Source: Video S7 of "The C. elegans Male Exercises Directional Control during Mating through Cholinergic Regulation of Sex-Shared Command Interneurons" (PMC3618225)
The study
The authors use cell ablation, light-driven activation or silencing of neurons, and mutants to ask how male-specific interneurons of the tail, PVY and PVX, influence direction of movement.

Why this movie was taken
It tests the light response of a solitary adult virgin male mutant for three acetylcholine receptor subunit genes (unc-29; acr-16 acr-18). Strains with the unc-29 mutation also carry a transgene restoring unc-29 in body wall muscle. The male carries array fkEx32: the nlp-14 promoter drives the blue-light-gated cation channel ChR2-YFP in PVY and PVX (and some other neurons), and Punc-122::GFP marks coelomocytes, seen as fluorescent spots on the body during the flash. He was raised with all-trans-retinal, which ChR2 needs. Blue light (470/40 nm) is given as a 500 ms flash while the male moves forward. Single panel, stereomicroscope; at the start the head is to the left and the tail to the right. Printed clock 0 to about 5.13 s, playback slowed; no scale bar.

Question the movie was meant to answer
What does this mutant male's movement do when PVY and PVX are activated by light?

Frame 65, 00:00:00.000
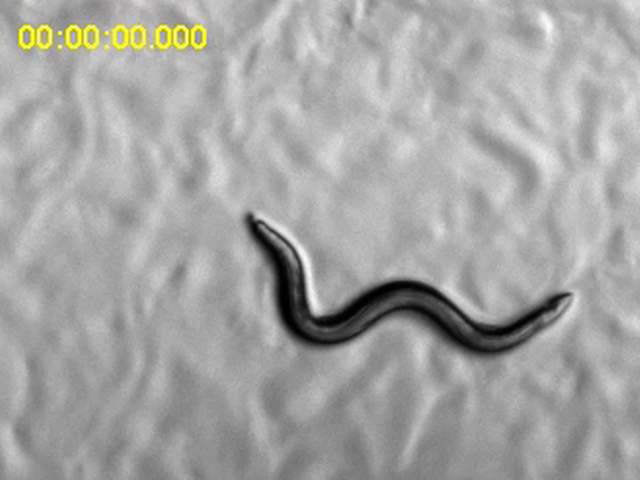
The animal is an adult *C. elegans* male whose crawling circuit is about to be driven from the tail. In this species, body wall muscle contracts alternately on the dorsal and ventral sides. From other work, B-type motor neurons, driven mainly by AVB and PVC, power forward crawling, while A-type motor neurons, driven by AVA and related command cells, power backing. PVY and PVX are male-specific tail interneurons; wiring data place them between mating sensory neurons and the command cells, notably AVA, so they could reverse a male when his tail contacts a mate. Here ChR2 will depolarize them without any mate.

The test is whether that drive still works without UNC-29, ACR-16 and ACR-18, subunits of nicotinic receptors that probably receive acetylcholine from PVY or its partners. Restoring UNC-29 in muscle helps separate a neuronal defect from weak muscle.

The male is now in his pre-flash state: no coelomocyte GFP is visible, so ChR2 should be closed. Smooth alternating bends run from his head to his tapered, paler tail, so motor neurons and muscle are producing a coordinated posture despite the mutations. One still frame cannot show direction; forward movement comes from the protocol and needs the next frames to confirm it.

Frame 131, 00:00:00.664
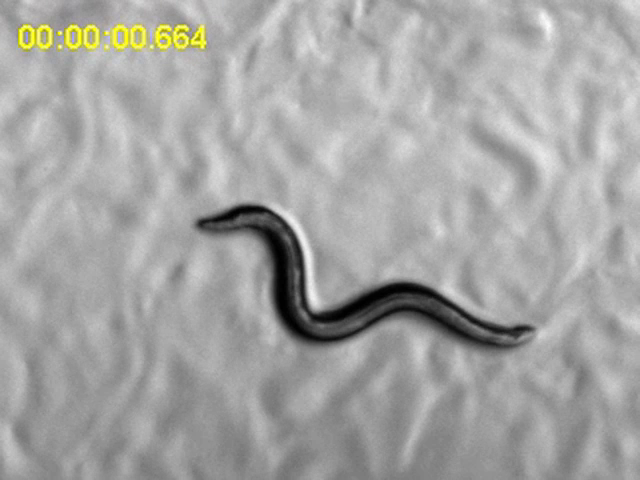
The male is crawling forward, which settles the direction the first frame left open. His head advances by roughly an eighth of a body length and swings over to start a new bend just behind its tip. The older bends stay almost fixed on the agar while his body slides through them, and the tail follows the path the body has already taken, flattening out of its last bend. Relative to his body, then, the bending wave is passing from head to tail, the pattern expected when the AVB/B-type motor neuron pathway dominates and AVA/A-type output is low; those neurons' activity is inferred, not seen.

No coelomocyte GFP appears, so this is still the unstimulated baseline. Smooth propagation shows that this mutant's motor neurons and UNC-29-rescued muscle can drive forward crawling. A missing reversal later would therefore be hard to blame on general paralysis, though backing itself has not yet been tested.

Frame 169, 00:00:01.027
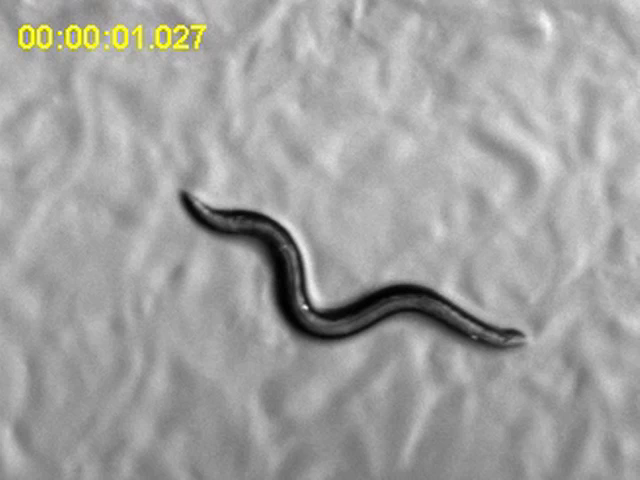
The flash has just begun, so PVY and PVX should now be depolarizing. It catches the male just after a spontaneous slowdown. Between about 0.8 and 0.9 s, still in the dark, his body almost stalls on its track: the tail gains only about 1 percent of body length in 0.24 s, against about 1 percent every 0.06 s before. He is picking up again as the light arrives. The older bends stay in place and no backward slip occurs. The stall coincides with his head swinging across to start a new bend, so it is probably ordinary variation in forward drive. PVY/PVX activation cannot have caused it.

Coelomocyte GFP is absent through clock 0.966 and appears by 1.027, with a bright spot at the mid-body bend and another near the tail. These scavenger cells are not part of the circuit: their glow reports blue light reaching the animal, not PVY firing. ChR2 opens within milliseconds, but at most about 60 ms of light has passed, too little to judge the response. Any later change in speed must be read against this uneven baseline.

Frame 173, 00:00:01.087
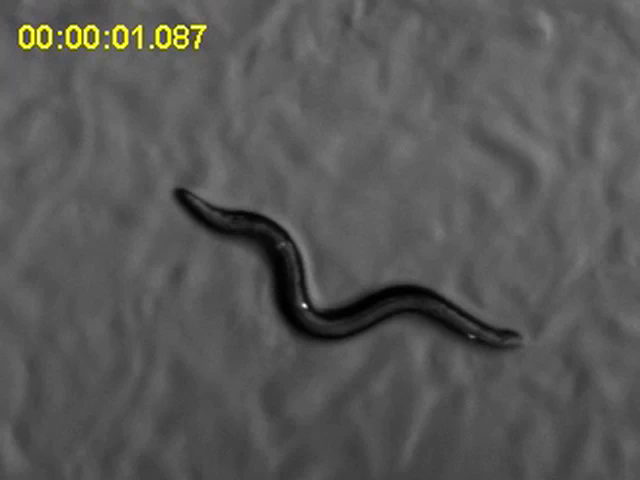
The male is still crawling forward about 60 to 120 ms into the flash, so any PVY/PVX drive has not yet overturned the forward program. The coelomocytes serve as landmarks fixed in his body: the mid-body and tail spots both shift slightly headward along his track. His head tip extends a little further as the head partly straightens, and the tail follows. The older bends keep their shape, with no halt and no new bend starting at the tail.

The coelomocyte GFP persists, so blue light is still reaching him; the darker field is a change in illumination or exposure, not the end of the stimulus.

This is not yet evidence that the mutations block the response. ChR2 current is fast, but PVY/PVX must still recruit AVA and A-type motor neurons, and muscle must then build force against a body already moving forward, probably taking longer than this.

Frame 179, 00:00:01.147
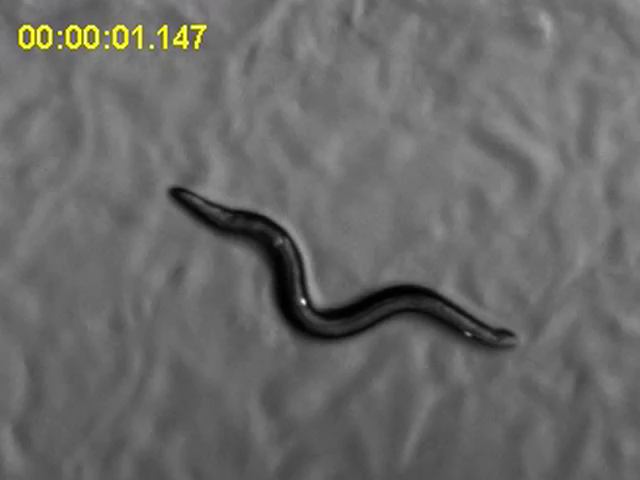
The forward program is still winning about 120 to 180 ms into the flash: PVY/PVX activation has not stopped the male, and he is recovering from his slowdown before the light. His coelomocytes show this best: the mid-body and tail spots, and a fainter one nearer the head, all slip headward along his track. The two bright spots and the tail advance by about 1 percent of body length, and the head tip by slightly more, back to the cruising pace he held earlier. Because the recovery began around or before light onset, it need not be a light response. The older bends hold their place on the agar and no tail-initiated wave appears.

The head continues to straighten as it extends, probably the ordinary turnover of a head bend. AVB/B-type output therefore probably still dominates. Either AVA has not been recruited strongly enough, or its effect has not yet reached muscle; these cannot be told apart yet. The persistent GFP shows that the light is still on, so a delayed reversal remains possible.

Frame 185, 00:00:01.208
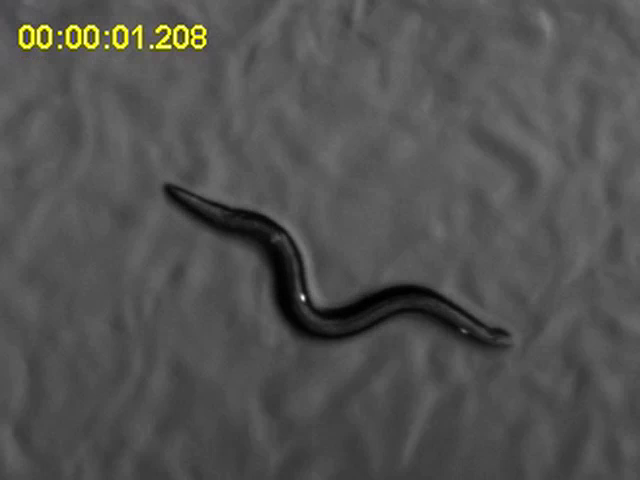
The male is still crawling forward roughly 180 to 240 ms into the flash, so PVY/PVX drive has not produced a measurable slowing. His head tip, the mid-body coelomocyte and the tail coelomocyte all move headward along the track by about one to one and a half percent of body length, at least the cruising pace he held before his pre-flash slowdown. The tail moves with them, so the whole body is advancing, rather than just the head extending. The older bends stay in place on the agar, which means the wave is still travelling from head to tail.

B-type motor neurons therefore probably still control the muscle. The coelomocyte GFP remains visible, so the light is still on and ChR2 should be holding PVY/PVX depolarized. The timing is now informative: in the companion movie of a male without these receptor mutations (Video S3), forward movement stops and backing starts within roughly 0.1 to 0.25 s of light onset. This mutant is reaching the end of that range with no sign of either, which fits a weakened cholinergic link to AVA. However, that is one other animal, and about half of the flash remains.

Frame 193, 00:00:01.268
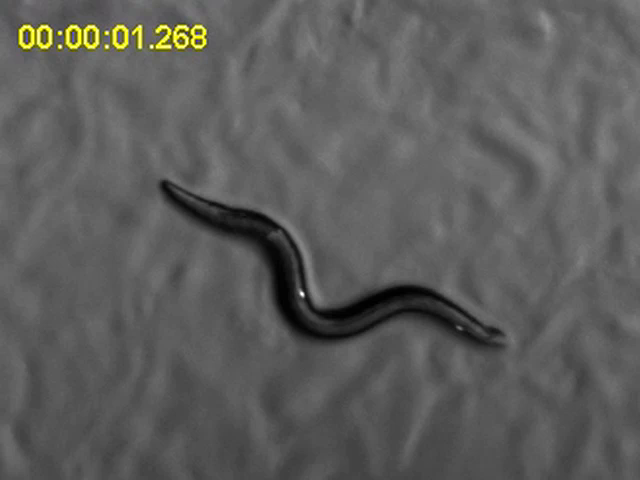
The male keeps crawling forward roughly 240 to 300 ms into the flash, so PVY/PVX drive still has not tipped the command circuit toward backing. His head tip, both bright coelomocytes and his tail all advance by about one percent of body length, at least matching his early cruising pace and well above the near-stall just before the light. The bends remain nearly fixed on the agar, and no bend starts at the tail.

The coelomocyte GFP shows that light is still reaching him. In other cells, ChR2 current peaks within milliseconds and then falls to a lower plateau, so its strongest depolarization has probably passed without a visible effect. That makes a simple delay less likely and fits weak cholinergic drive onto AVA. Poor ChR2 activation of PVY/PVX in this animal would look the same, since their activity is not recorded. The rest of the flash and the period after it must still be checked for a late reversal.

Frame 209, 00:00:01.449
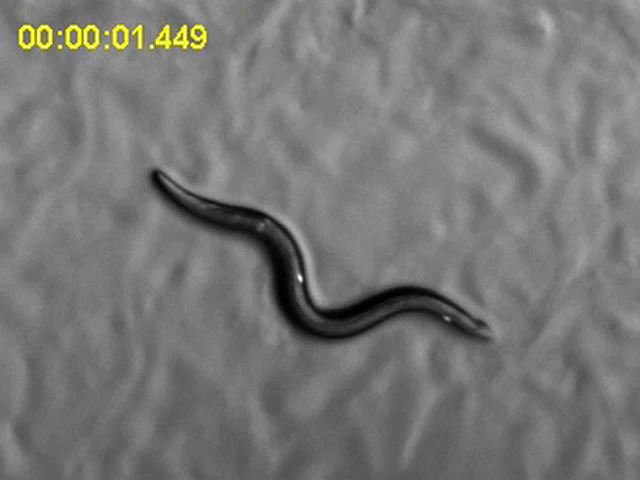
The male is still crawling forward about 420 to 480 ms into the flash, so nearly the whole stimulus has passed without PVY/PVX drive reversing or slowing him. His head tip, the mid-body and tail coelomocytes, and his tail all advance by about 3 to 4 percent of body length in 180 ms, in even steps at or slightly above his early cruising pace. His head also curves more strongly to one side while the older bends hold their place on the agar. The head circuit is therefore still making new bends for the B-type motor neurons to pass tailward.

Coelomocyte GFP persists, so blue light is still reaching him. Several hundred milliseconds is ample for this response in a male without the receptor mutations, who is already backing within about a quarter of a second in the companion Video S3, so slow muscle build-up is a weak explanation. Failed nicotinic transmission onto AVA is now more plausible, though weak ChR2 drive in this male remains possible, and a reversal after the flash is not yet excluded.

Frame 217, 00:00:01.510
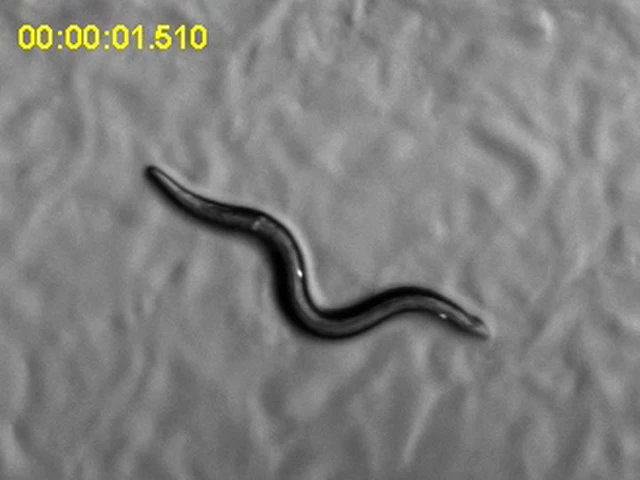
The male is still crawling forward as the flash reaches its end, about 480 to 540 ms after light onset, so essentially the whole period of PVY/PVX stimulation has passed without a reversal. His head tip, both bright coelomocytes and his tail each advance by a little over one percent of body length, in line with his early cruising pace, while the older bends stay in place on the agar. B-type output therefore probably still dominates, with no sign of a wave starting at the tail.

The coelomocyte GFP is still visible, so the light is on or has only just ended; ChR2 should close within tens of milliseconds afterwards. The result fits a lost nicotinic step between PVY/PVX and backing. Other work makes AVA a good candidate site, since ACR-16 there supports acetylcholine currents and reversals [PMC12507281], but movement alone cannot place the defect. ACR-16 also works in body wall muscle in other studies and is not restored here, although his steady crawling argues against general muscle weakness. A late reversal remains possible.

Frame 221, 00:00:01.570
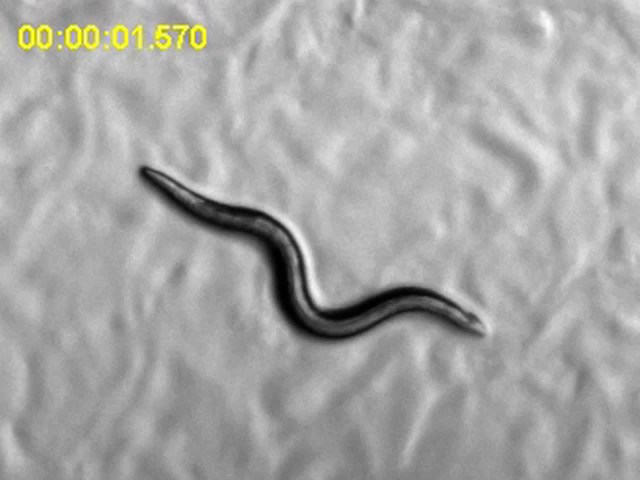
The male has come through the whole flash still crawling forward, and the light is now off. Coelomocyte GFP, visible at clock 1.510, has vanished by 1.570, so the blue light lasted roughly 480 to 600 ms, in line with the 500 ms protocol. ChR2 should be closing within tens of milliseconds, letting PVY and PVX return toward rest; that repolarization is inferred, not seen.

His head tip and tail each advance by about one percent of body length, near the earlier pace, while the older bends hold their place on the agar. Losing the light therefore changes his movement no more than receiving it did, and AVB/B-type drive probably dominated throughout.

From here, backing would need activity that outlasts the light, such as a sustained AVA state or slow peptide signalling. Without one, the result best fits broken nicotinic transmission, although weak ChR2 activation in this male is still not excluded.

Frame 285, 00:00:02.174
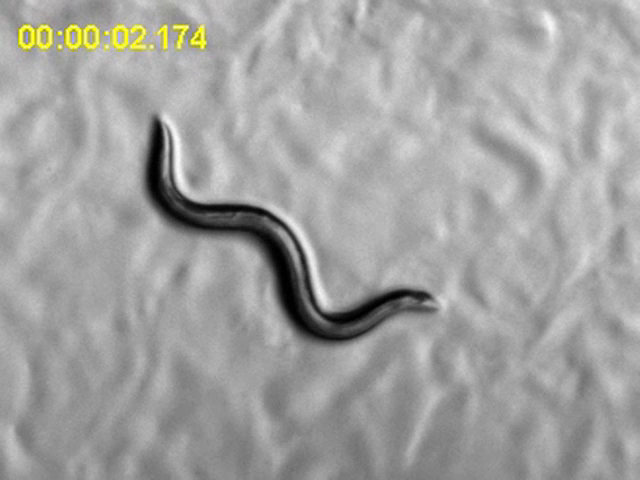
The male keeps crawling forward for about 0.6 s after the light goes off, so no delayed backing has followed PVY/PVX stimulation so far. His tail advances steadily along the track by roughly 12 percent of body length, essentially the pace he kept during the flash. It slides through the rearmost bend, while the mid-body bends stay nearly fixed on the agar.

His head swings strongly to one side, leaving a deep new bend just behind it, and the tip then starts to swing back. The bend alternates with the one behind it, so this is probably the normal head rhythm supplying the next bend for B-type motor neurons to pass tailward, not the start of an escape turn.

A sustained AVA state or fast-acting peptide effect is therefore less likely. The result still fits nicotinic transmission lost between PVY/PVX and the backing circuit, but movement cannot distinguish that from weak ChR2 activation in this male.

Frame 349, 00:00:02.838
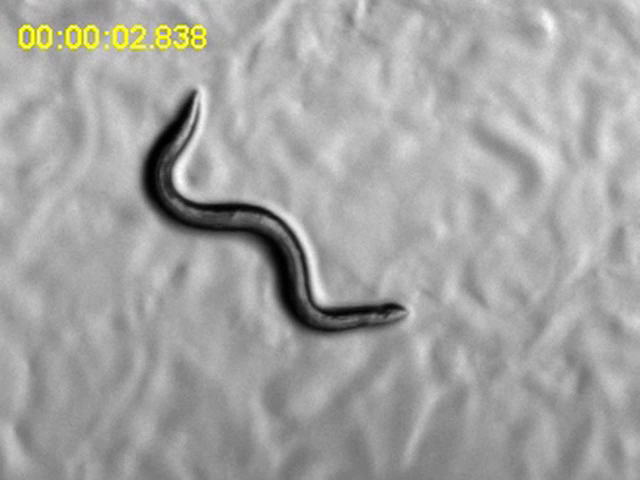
The male is still under forward drive 1.2 to 1.3 s after the light went off, but more slowly than before. His tail advances about 7 to 8 percent of body length in 0.66 s, against roughly 12 percent in the previous 0.6 s, and moves at only about half that pace over the last 0.3 s. The mid-body bends stay in place while the rearmost bend flattens behind its apex. His tail never backs along the track, so A-type output has probably not taken over.

The swing back of the tip noted earlier was brief: his head folds deeper into the same bend, then uncurls and extends forward. The head motor circuit is therefore still alternating, and this was not an escape turn.

The slowing comes long after ChR2 should have closed. He also slowed, more sharply, during a head swing before any light was given, so this is probably the same spontaneous variation in forward drive, though a weak late effect cannot be excluded. The absence of reversal still fits lost nicotinic transmission or poor ChR2 drive.

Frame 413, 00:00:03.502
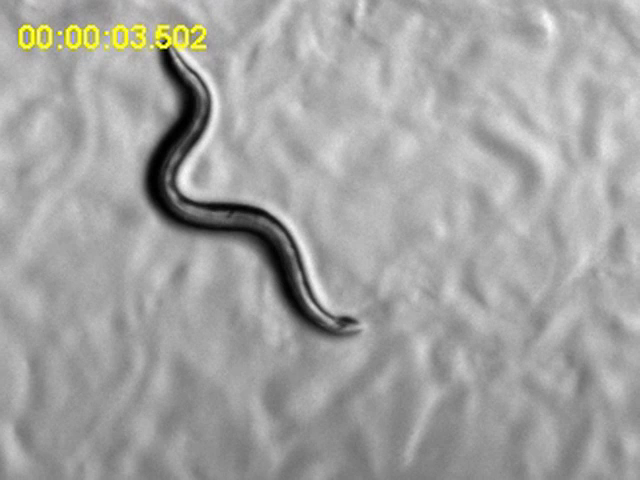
The male regains his forward pace about 1.9 s after the light went off, so the earlier slowing did not lead into backing. His tail advances roughly 11 percent of body length in 0.66 s, slowly at first and then at nearly its flash-period rate. It is drawn into the rearmost bend, which flattens as it passes out of the body, while the bends ahead of it hold their place on the agar.

His head first extends nearly straight, then swings to the opposite side and leaves a new bend just behind it. The deep bend is now followed by its normal counterpart, which supports ordinary head alternation rather than an escape turn. The head circuit is feeding a new wave to be passed tailward, probably by B-type motor neurons under AVB drive.

Recovery of speed makes spontaneous variation the better reading of the slowing, and a delayed PVY/PVX effect less likely. It does not separate lost nicotinic transmission from weak ChR2 activation.

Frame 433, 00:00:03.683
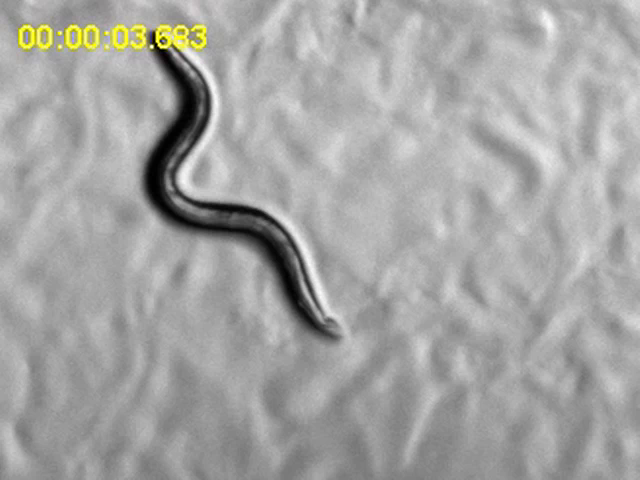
The male keeps crawling forward about 2.1 s after the light went off, and the pace he had recovered holds. His tail is drawn headward by about 5 percent of body length in 0.18 s, at least matching his flash-period rate. Part of that comes from the tail tip straightening out of its last bend as the bend leaves the body. His head tip advances by a similar amount along its new line, while the mid-body bends stay in place on the agar. The whole body is therefore moving, with waves still running from head to tail, probably through B-type motor neurons under AVB drive.

The straightening tail is not a tail-initiated wave: it follows the existing track headward, and no backward slip occurs. This strengthens the reading that the earlier slowing was spontaneous. More time without backing makes a lasting PVY/PVX effect less likely, but adds nothing to the choice between lost nicotinic transmission and weak ChR2 drive.

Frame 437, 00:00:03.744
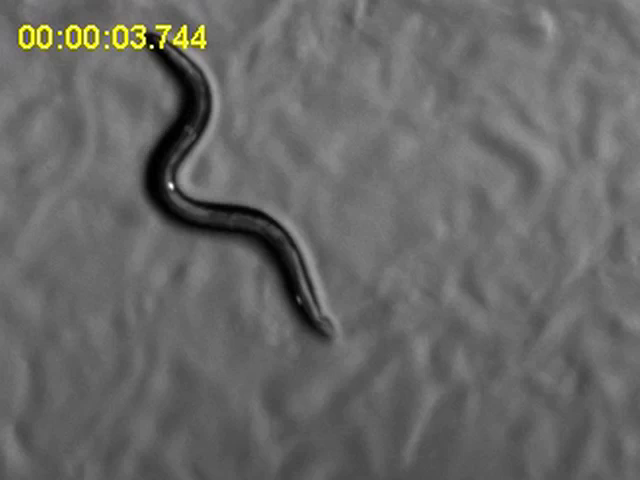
The male is receiving a second blue flash, so PVY and PVX should be depolarizing again while he crawls forward. Coelomocyte GFP, absent at clock 3.683, is present by 3.744 at the mid-body bend and near the tail, with a fainter spot nearer the head. At most about 60 ms of light has passed, too little to judge the response.

His head tip and tail both advance by a little over one percent of body length, and the bends hold their place on the agar, so forward drive, probably AVB/B-type, is intact as the light arrives.

This repeats the test in the same animal, about 2.1 s after the first flash ended without any backing. Another failure would make a chance miss less likely, but could not exclude poor ChR2 drive. In other cells, ChR2's peak current recovers over seconds in the dark, so this drive may start somewhat weaker.

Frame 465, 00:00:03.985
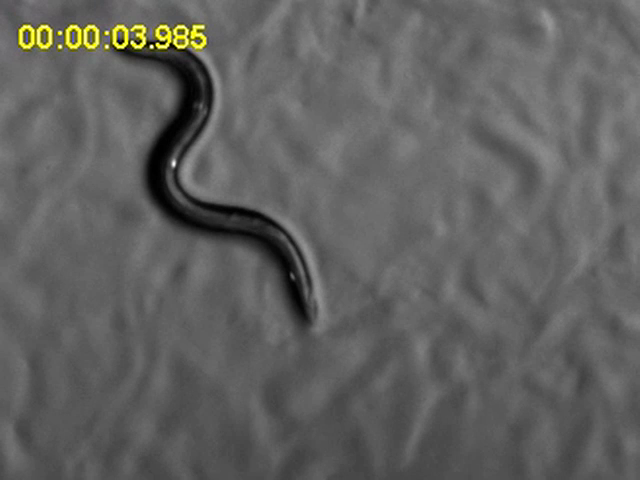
The male keeps crawling forward roughly 240 to 300 ms into the second flash, so renewed PVY/PVX stimulation has not tipped him toward backing either. The mid-body coelomocyte, the tail coelomocyte and the tail tip all move headward by about 5 percent of body length in 0.24 s, in steady steps close to the pace during the first flash. The bends hold their place on the agar and no wave starts at the tail, so B-type motor neurons under AVB drive probably still dominate.

His head curves further round, deepening the bend just behind it. This is probably the head circuit building the next bend for forward crawling, since the rest of the body never pauses.

The persisting GFP shows that light is still reaching him. Matching failures at the same point in two flashes make a chance miss less likely and fit lost nicotinic transmission, but consistently weak ChR2 drive would repeat in the same way.

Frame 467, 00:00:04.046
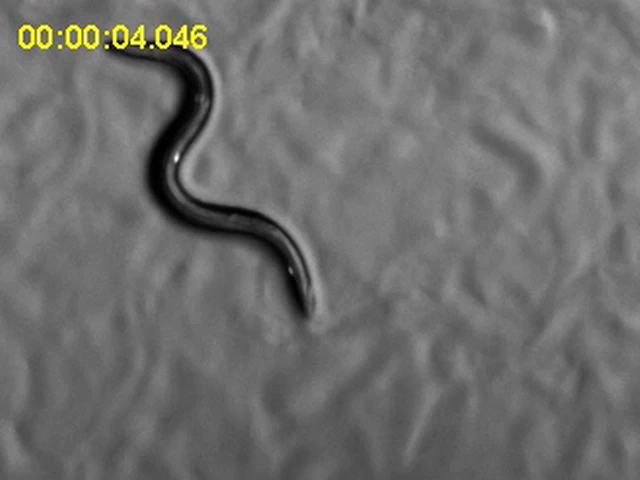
The male keeps crawling forward roughly 300 to 360 ms into the second flash, and PVY/PVX stimulation has not even slowed him. His mid-body and tail coelomocytes and his tail tip each move headward along the track by about 1.5 percent of body length in 0.06 s, at least matching the pace earlier in this flash. The head tip advances by a little more, though the printed clock partly hides it. The bends stay in place on the agar and no wave starts at the tail, so AVB/B-type drive probably still dominates over AVA/A-type output.

The persisting coelomocyte GFP shows that blue light is still reaching him. ChR2 has probably already relaxed from its peak current to its plateau, so the strongest drive of this flash has again passed without effect. That fits lost nicotinic transmission to the backing circuit, with weak ChR2 activation still the main alternative.

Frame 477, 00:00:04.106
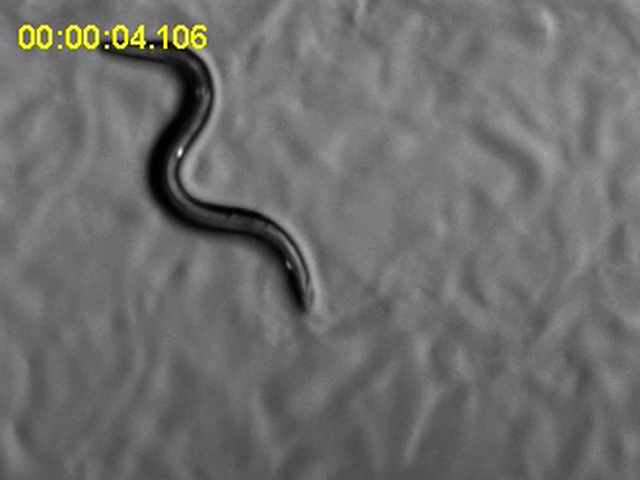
The male is still crawling forward roughly 360 to 420 ms into the second flash, so most of this stimulus too has passed without PVY/PVX drive slowing or reversing him. His mid-body and tail coelomocytes each move headward along the track by about 1.4 to 1.6 percent of body length in 0.06 s, no slower than in the previous interval and a little faster than during the first flash. The tail tip follows, and the older bends hold their place on the agar, so the whole body is advancing under what is probably AVB/B-type control.

Coelomocyte GFP persists, so the blue light is still on. The second flash is now approaching the point where the first had already failed, and slow synaptic or muscle build-up is again a weak explanation. The repeat fits lost nicotinic transmission to the backing circuit, but without a recording from PVY/PVX it still cannot exclude weak ChR2 drive.

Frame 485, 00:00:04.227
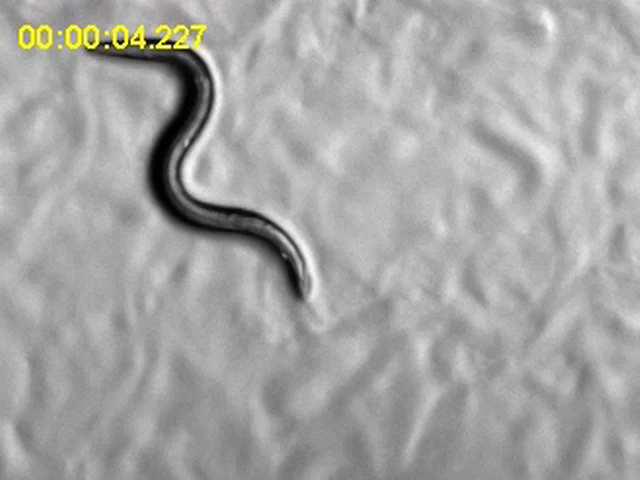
The male reaches the end of the second flash still crawling forward, so about 480 to 540 ms of renewed PVY/PVX stimulation has again failed to start backing. Coelomocyte GFP is bright at clock 4.166 but much fainter at 4.227 as the field brightens, so the blue light is probably just switching off, with part of this exposure still lit. ChR2 should close within tens of milliseconds.

Both coelomocytes move headward by about 2.5 to 2.7 percent of body length in 0.12 s, and his tail tip follows. The last step looks slightly short, but the spots were lit for only part of that exposure, so they may record an earlier position; this is not a convincing slowing. The older bends hold their place, as expected if AVB/B-type drive still dominates.

Two complete flashes without reversal fit lost nicotinic transmission to the backing circuit; consistently weak ChR2 drive remains possible, and a late response must still be checked.

